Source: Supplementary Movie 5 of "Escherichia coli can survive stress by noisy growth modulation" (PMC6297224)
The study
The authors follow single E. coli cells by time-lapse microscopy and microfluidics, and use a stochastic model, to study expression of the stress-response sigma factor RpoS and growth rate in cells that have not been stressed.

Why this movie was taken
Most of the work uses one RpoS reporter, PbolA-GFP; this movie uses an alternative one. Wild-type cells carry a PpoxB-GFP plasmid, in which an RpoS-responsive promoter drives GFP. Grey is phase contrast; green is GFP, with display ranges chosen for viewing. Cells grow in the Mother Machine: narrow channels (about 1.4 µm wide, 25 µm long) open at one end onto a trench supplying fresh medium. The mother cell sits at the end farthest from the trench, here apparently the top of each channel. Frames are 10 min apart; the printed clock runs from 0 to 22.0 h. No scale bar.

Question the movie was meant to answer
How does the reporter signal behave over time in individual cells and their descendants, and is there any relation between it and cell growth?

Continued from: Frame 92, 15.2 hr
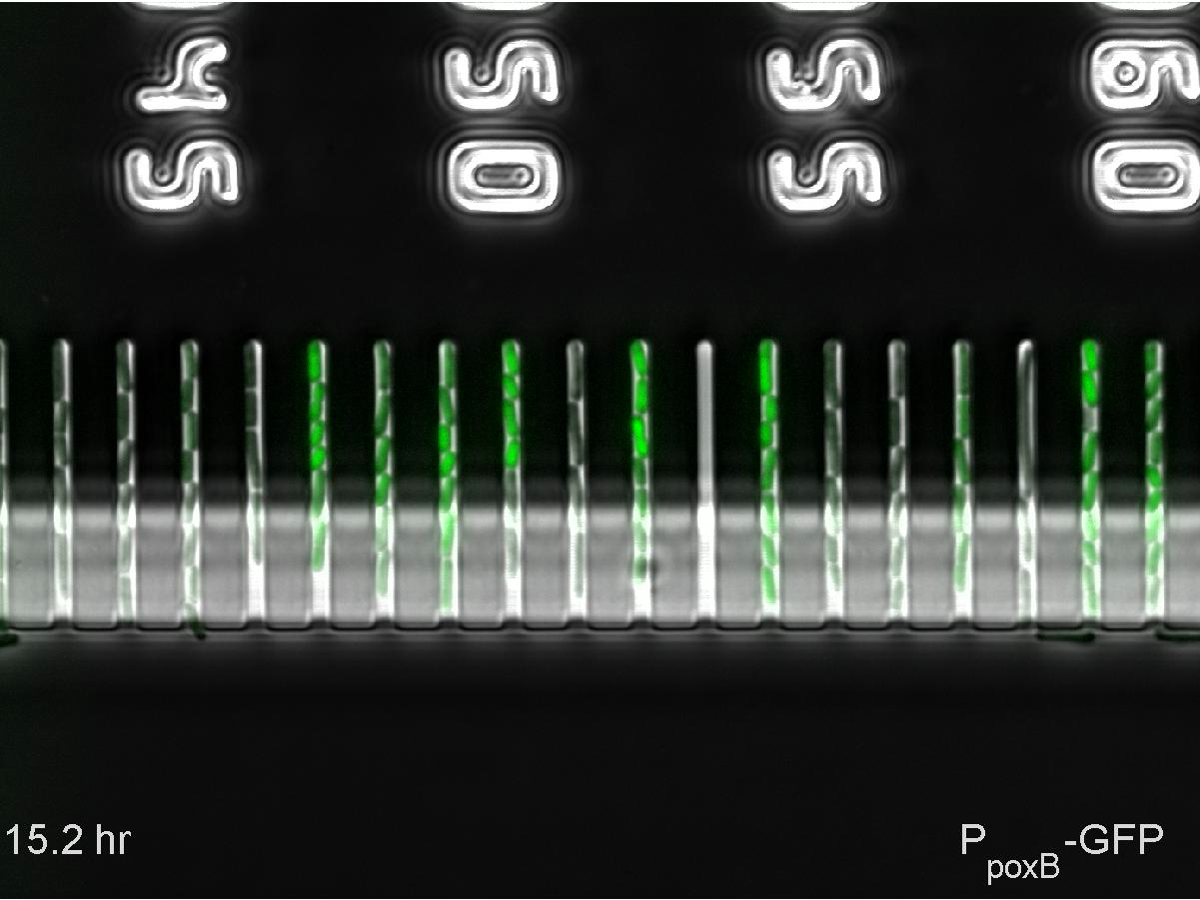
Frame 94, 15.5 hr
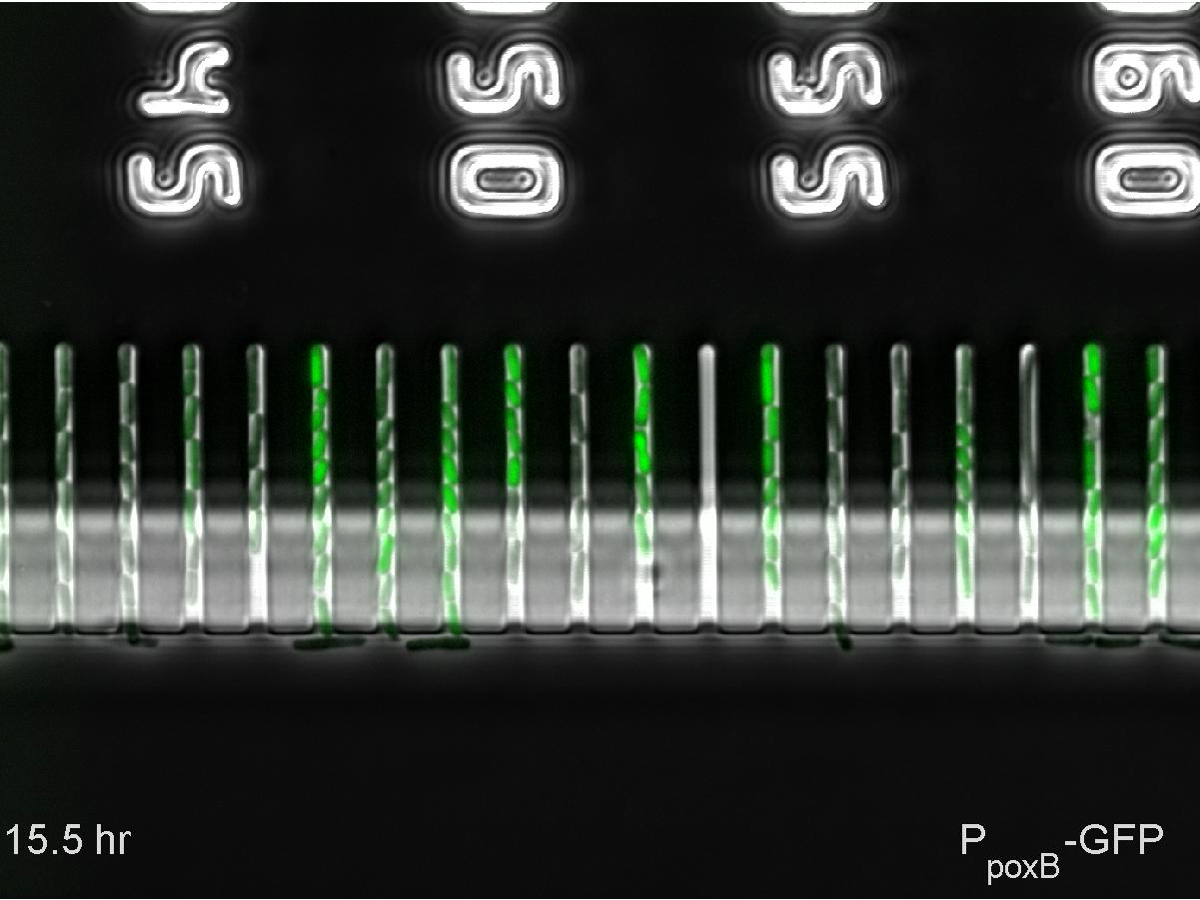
Slow expansion again accompanies sustained PpoxB output, while a neighbouring family sheds its GFP. Three channels before the empty one, the bright block lengthens only about 1.1-fold in 20 minutes, close to two hours per doubling, so its slowdown persists. The bright family three channels further away behaves similarly, and its mother stays strongly labelled. Between them, moderately labelled cells at the closed end push a brighter pair about 1.3-fold farther out, near 50 minutes per doubling. The dimmer family beside that one moves its brightest relatives out faster still, near 40 minutes, although its cells are now short: another sign that division timing blurs the link between size and growth.

At the far edge, the mother and her neighbours dim while brighter relatives approach the trench, so the modest rise noted there was probably brief. The isolated bright pair still barely lengthens. Lineages therefore keep independent RpoS activity and growth, but no onset here shows which changes first.

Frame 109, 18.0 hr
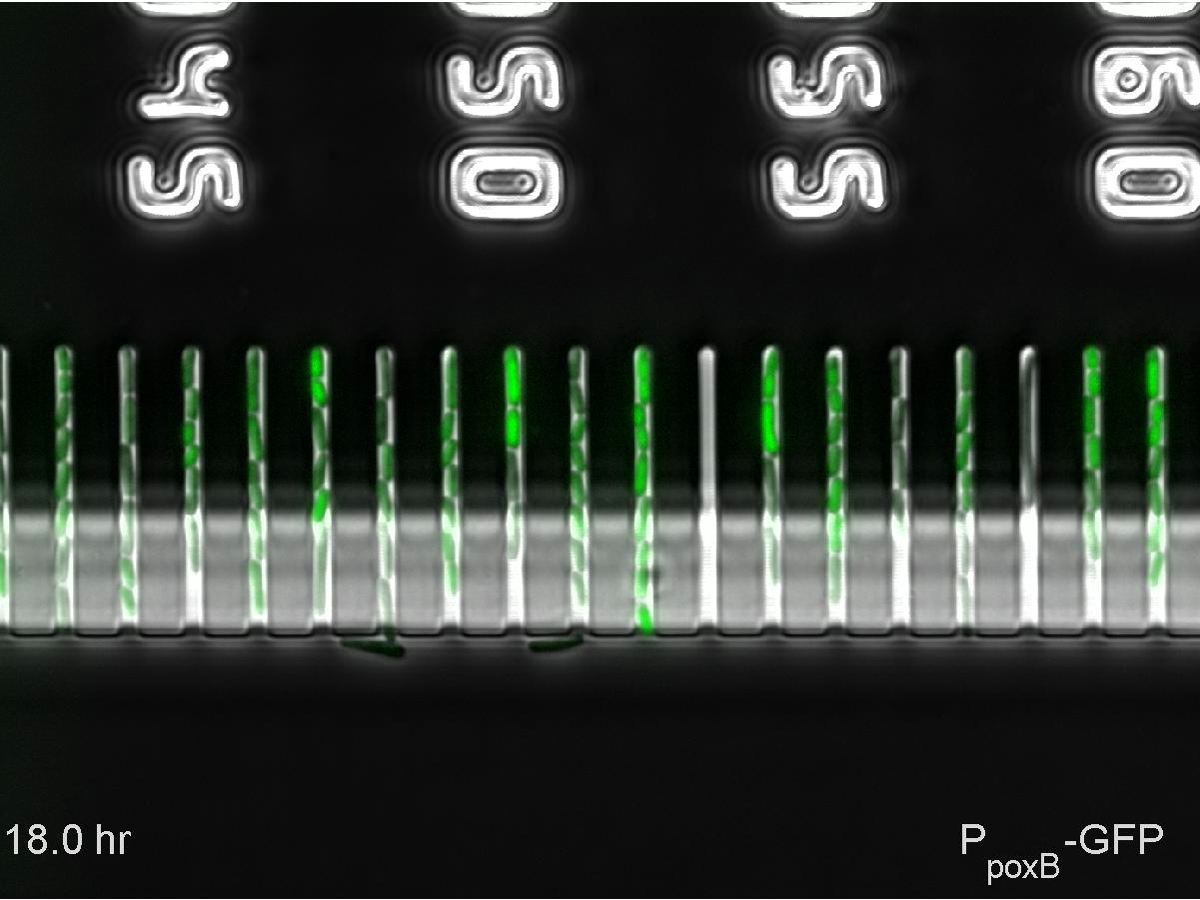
High PpoxB output persists mainly near the mothers, while daughters pushed outward diverge. Across the empty channel, the bright mother of 15.5 h becomes a bright mother and neighbour whose combined length grows only about 1.75-fold in 2.5 h, a doubling time near three hours. They keep a sharp border with dim relatives, so slow growth and GFP last together. On the other side, a bright cell divides and its inner daughter ends about threefold farther out, near 95 minutes per doubling on average, still bright; synthesis probably continues.

Three channels before the empty one, the slowdown noted earlier does not last: the block expands about 1.8-fold by 16.7 h, near 80 minutes per doubling, and its middle cells fade. Its mother and neighbour then brighten strongly while elongating little, so RpoS activity has probably renewed there.

At the far side, the long-isolated pair grows into a row that pushes the old remnant outward and has dimmed by 18.0 h, so growth recovered and permanent damage is largely excluded. Between 17.2 and 17.3 h, two nearby families lose all their outer cells at once, including everything beyond the undivided, arrested cell. That must be washout rather than growth, so the emptying of a channel is not always a measure of division. The edge mother and several dim families gain GFP as others fade. Causality remains open.

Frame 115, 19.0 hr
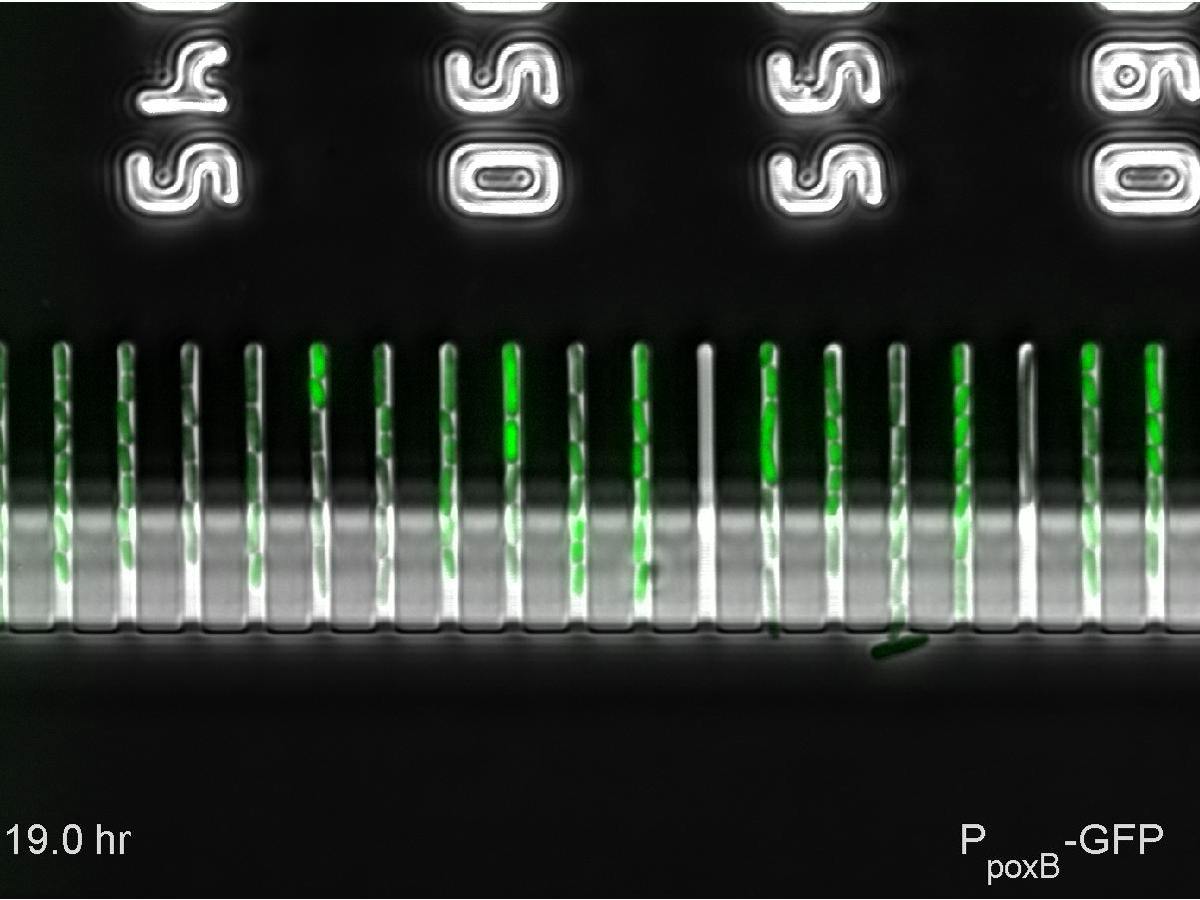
Slow growth and high PpoxB output persist together in some lineages, but one pair breaks the pattern. Three channels before the empty one, the bright mother and neighbour lengthen only about 1.2-fold in an hour without dividing, implying a doubling time above three hours, and keep gaining GFP slowly. Three channels further away, a bright pair lengthens by less than a tenth. The dim cells beyond it expand about 1.5-fold or more in 20 minutes, expelling their last bright relative.

Across the empty channel, the mother divides by about 18.7 h into two short cells with little net elongation. Her brighter neighbour lengthens about 1.5-fold without dividing and stays bright, so it probably keeps synthesising GFP. Here the brighter cell grows faster, so the association is statistical rather than strict; GFP also outlasts the RpoS activity that produced it.

Elsewhere, a family of short cells four channels beyond the empty one brightens. Another, two channels outward from the slowest bright pair, sweeps out its bright members at roughly 30 minutes per doubling. Pulses remain unsynchronised.

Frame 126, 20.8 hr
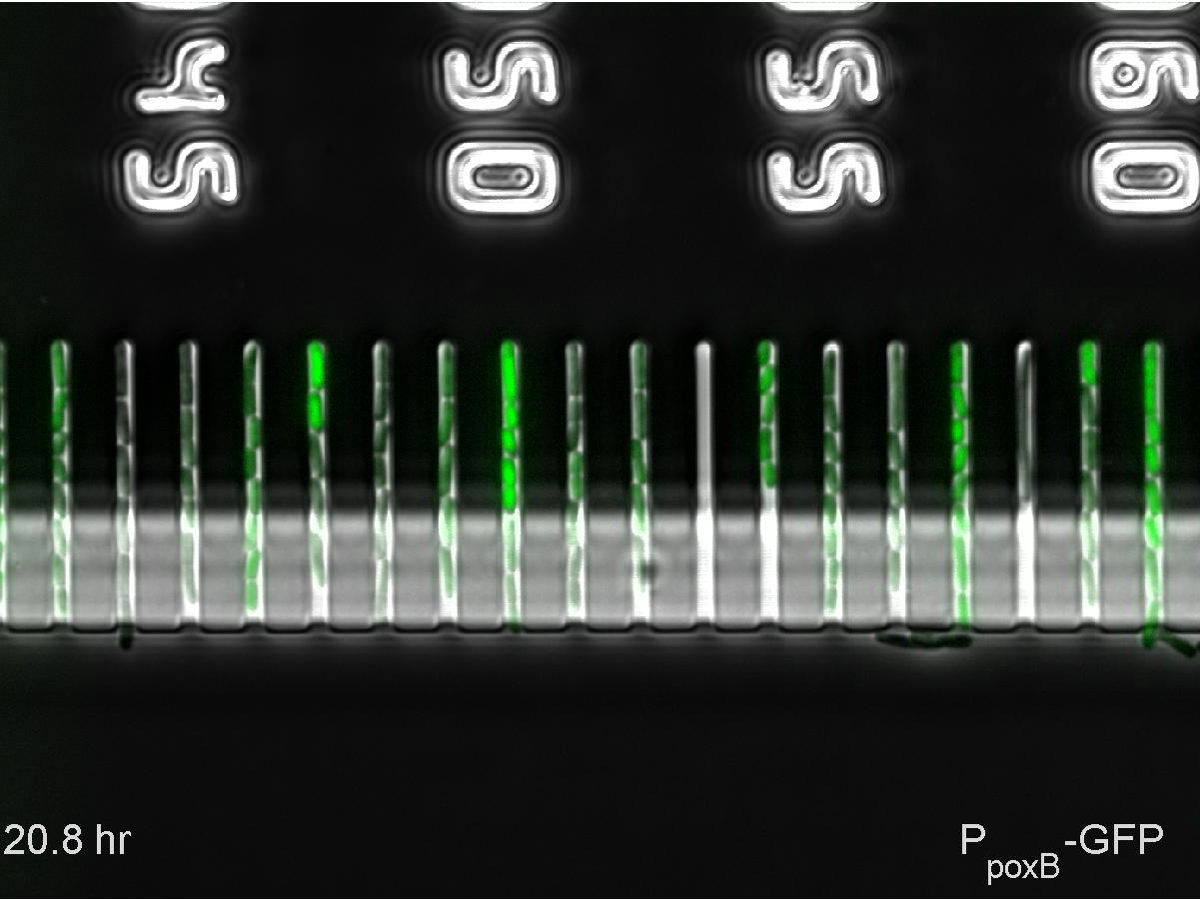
Cell growth and division come apart in the family across the empty channel. The mother's bright neighbour keeps elongating, apparently without dividing, into a filament about twice its starting length by 20.2 h (doubling in roughly 70 minutes). It stays almost as bright, so it must be making GFP to offset dilution. A division block, perhaps from SOS-induced FtsZ inhibition, could explain this; nothing here ties it to RpoS. At 20.3 h a cell of ordinary length appears at its inner end, probably its first late division. By 20.5 h the filament is gone, the channel beyond is empty and no remnant is left, so it probably slid out, though lysis cannot be excluded. Of the cells left behind, the mother and her neighbour barely grow, while the dimmer ones beyond them resume extending by 20.8 h.

The slow bright families persist and gain more GFP: three channels before the empty one, the pair lengthens only about 1.45-fold in 1.8 h yet divides into four bright cells, and the pair three channels further away lengthens about 1.4-fold. Synthesis there exceeds even slow dilution. Beside the empty channel, dim, longer cells replace the expelled bright ones. The filament is probably a special exception to the association.

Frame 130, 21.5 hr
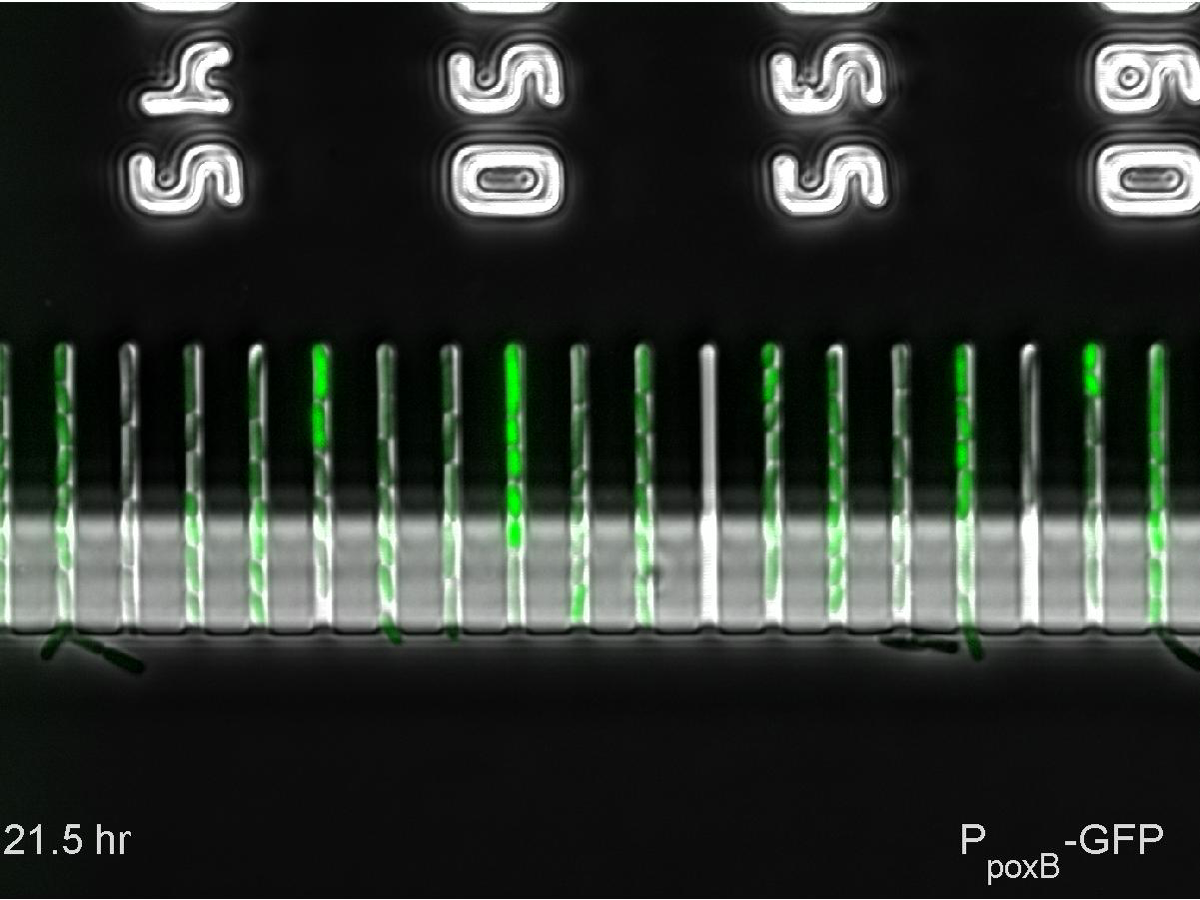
Slow, high-PpoxB lineages persist beside fast, diluting ones, and one family shows both. Across the empty channel, the mother and her neighbour, still well labelled, lengthen only about a tenth in 40 minutes. The relatives beyond them roughly double in that time, dim and refill the space left by the filament, although loosened spacing may contribute. Their shared channel again suggests a difference in internal state.

Three channels before the empty one, the bright block extends about 1.2-fold, over two hours per doubling. Its outer member divides, and the cells stay bright, so synthesis probably still offsets dilution. The bright pair three channels further away behaves alike. The dim family between the brightest block and the empty channel expels its brighter relatives at about 35 minutes per doubling.

At the far edge, the mother and her neighbours become longer and dimmer as short bright relatives leave, so that pulse is probably ending. The association holds, but its cause remains open.

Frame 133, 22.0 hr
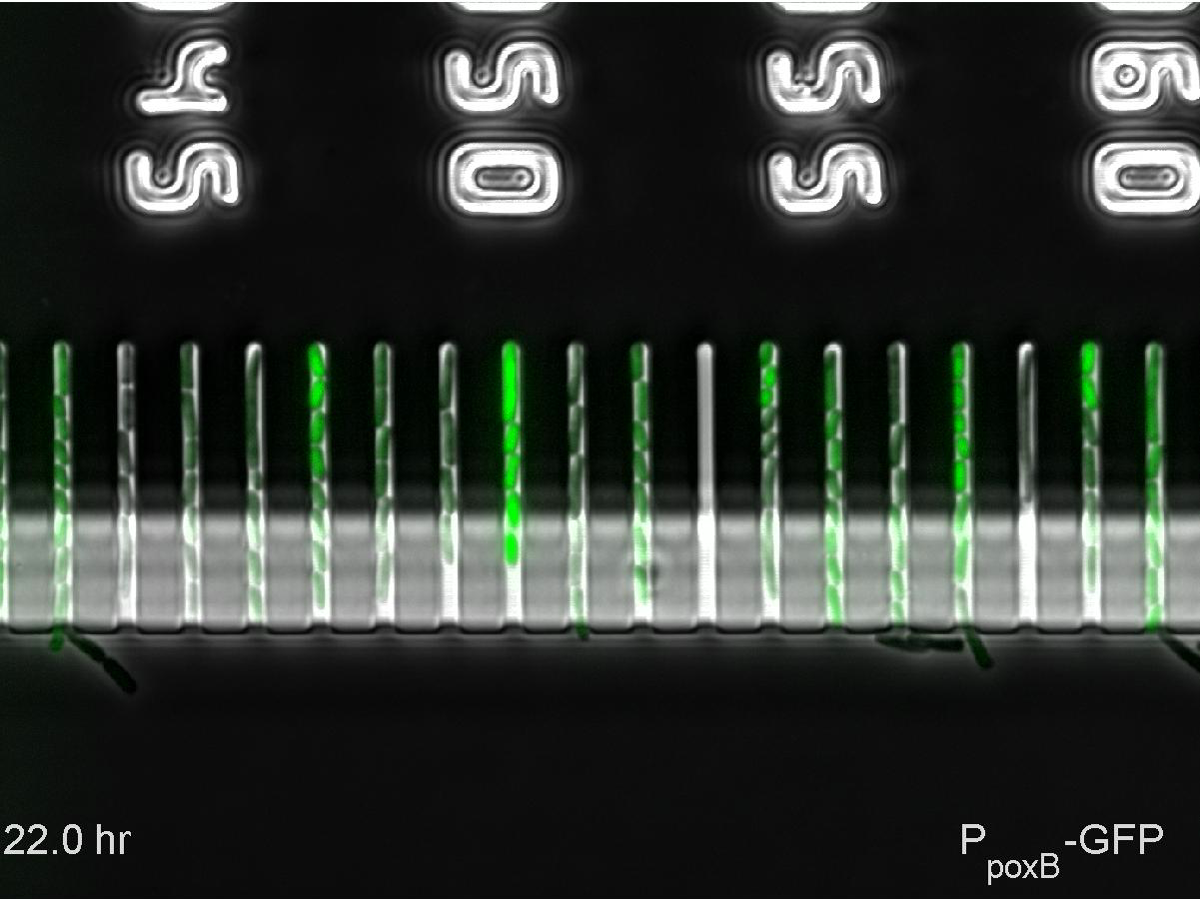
One slow, bright family loosens its grip while another holds. In the bright pair at the closed end, three channels beyond the brightest family, two long cells become four short ones. Their block extends about 1.3-fold in 30 minutes, mostly in the last 20, and the cells dim slightly by 22.0 h, as if PpoxB output is falling while growth recovers. The two changes overlap too closely to order.

The brightest block lengthens less than 1.1-fold and stays at its brightest, although it now ends in open channel near the trench. Poor access to medium therefore seems an unlikely cause. Two dim families flush out brighter relatives at roughly 35 minutes per doubling, while another bright pair near the far edge extends about 1.3-fold, near 80 minutes per doubling, a reminder that the rule is graded.

Across 22 hours, RpoS activity probably rises and falls separately in each lineage. High PpoxB output usually accompanies slow growth, but this movie alone cannot show which drives which.

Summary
In unstressed E. coli, RpoS is known to be kept low mainly by RssB-directed ClpXP proteolysis (PMC10957080); what escapes competes for RNA polymerase (PMC7527412) and drives PpoxB. The GFP, probably stable, passes to daughters at division and is diluted by growth, so brightness combines promoter activity with growth rate. Families sharing one medium supply already differed at 0 h, and within two hours several brightened or dimmed independently. High-reporter episodes then rose and fell out of step, some briefly, others for hours; a family's level loses half its memory in about 90 minutes and is nearly unrelated to other families' levels. Around 8.7–9.5 h, a bright family kept dividing while elongating slowly and became a row of short cells. From 13.2 h, bright mothers and neighbours often grew more slowly than dimmer relatives in the same channel, pointing to internal differences. Bright blocks commonly needed about 70 minutes to over three hours to double, dim families about 30–40. One cell beside a bright mother lysed at about 11.1 h; that mother's slow lineage later grew into a dimmer row by 18.0 h. Several families stayed bright for hours in the second half, so the average reporter level there was about one and a half times that of the first, for unknown reasons.

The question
The movie answers partly. PpoxB output fluctuates in individual lineages, is inherited for a few generations and usually accompanies slow growth. Estimated from expansion near the closed ends, the dimmest fifth of intervals doubled in a median of about 36 minutes and the brightest fifth in about two hours; growth and GFP were negatively related in all 16 families compared separately. Some slow cells brightened or held GFP while growing, so dilution alone cannot explain the signal. The filament around 19.0–20.2 h, which was bright yet grew well, and a dim cell that stopped growing by about 10 h without brightening show that the rule is not strict. Order remains unresolved. GFP level follows growth best with a delay of 20–30 minutes, as an accumulating, diluted protein would; the GFP synthesis inferred from it changes with growth or up to half an hour before. That estimate itself depends on growth, so it cannot establish cause. Rates assume uniform growth within a family and ignore gaps.

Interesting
1. Cells in bright families can divide with little elongation (9.5 and 14.0 h). This resembles the short cells of stationary phase, whose shape RpoS is known to control (PMC7527412). Confidence is moderate for the pattern, low for the mechanism. Segmented lineages of wild-type and rpoS-deletion cells, carrying an RpoS-independent marker and FtsZ label, would test it.

2. Long-lived bright blocks often include the mother (13.2, 15.5, 22.0 h). Old-pole inheritance or local conditions could favour high RpoS, but outer cells are washed out sooner, which biases what persists. Confidence is low. Comparing sisters by pole age, including in channels open at both ends, would separate these.

3. In the channel beside the long-lived bright family, a mother stopped dividing at about 5.5 h, lengthened roughly threefold, and stopped growing by about 10 h. She then stayed dark and unchanged to the end, while cells beyond her persisted until they were washed out at 17.3 h. Blocked division followed by death is likely, though plasmid loss could add to the darkness. Confidence is high for the arrest, low on why. A membrane-integrity dye, an SOS reporter and a constitutive plasmid-borne fluorophore would distinguish these.

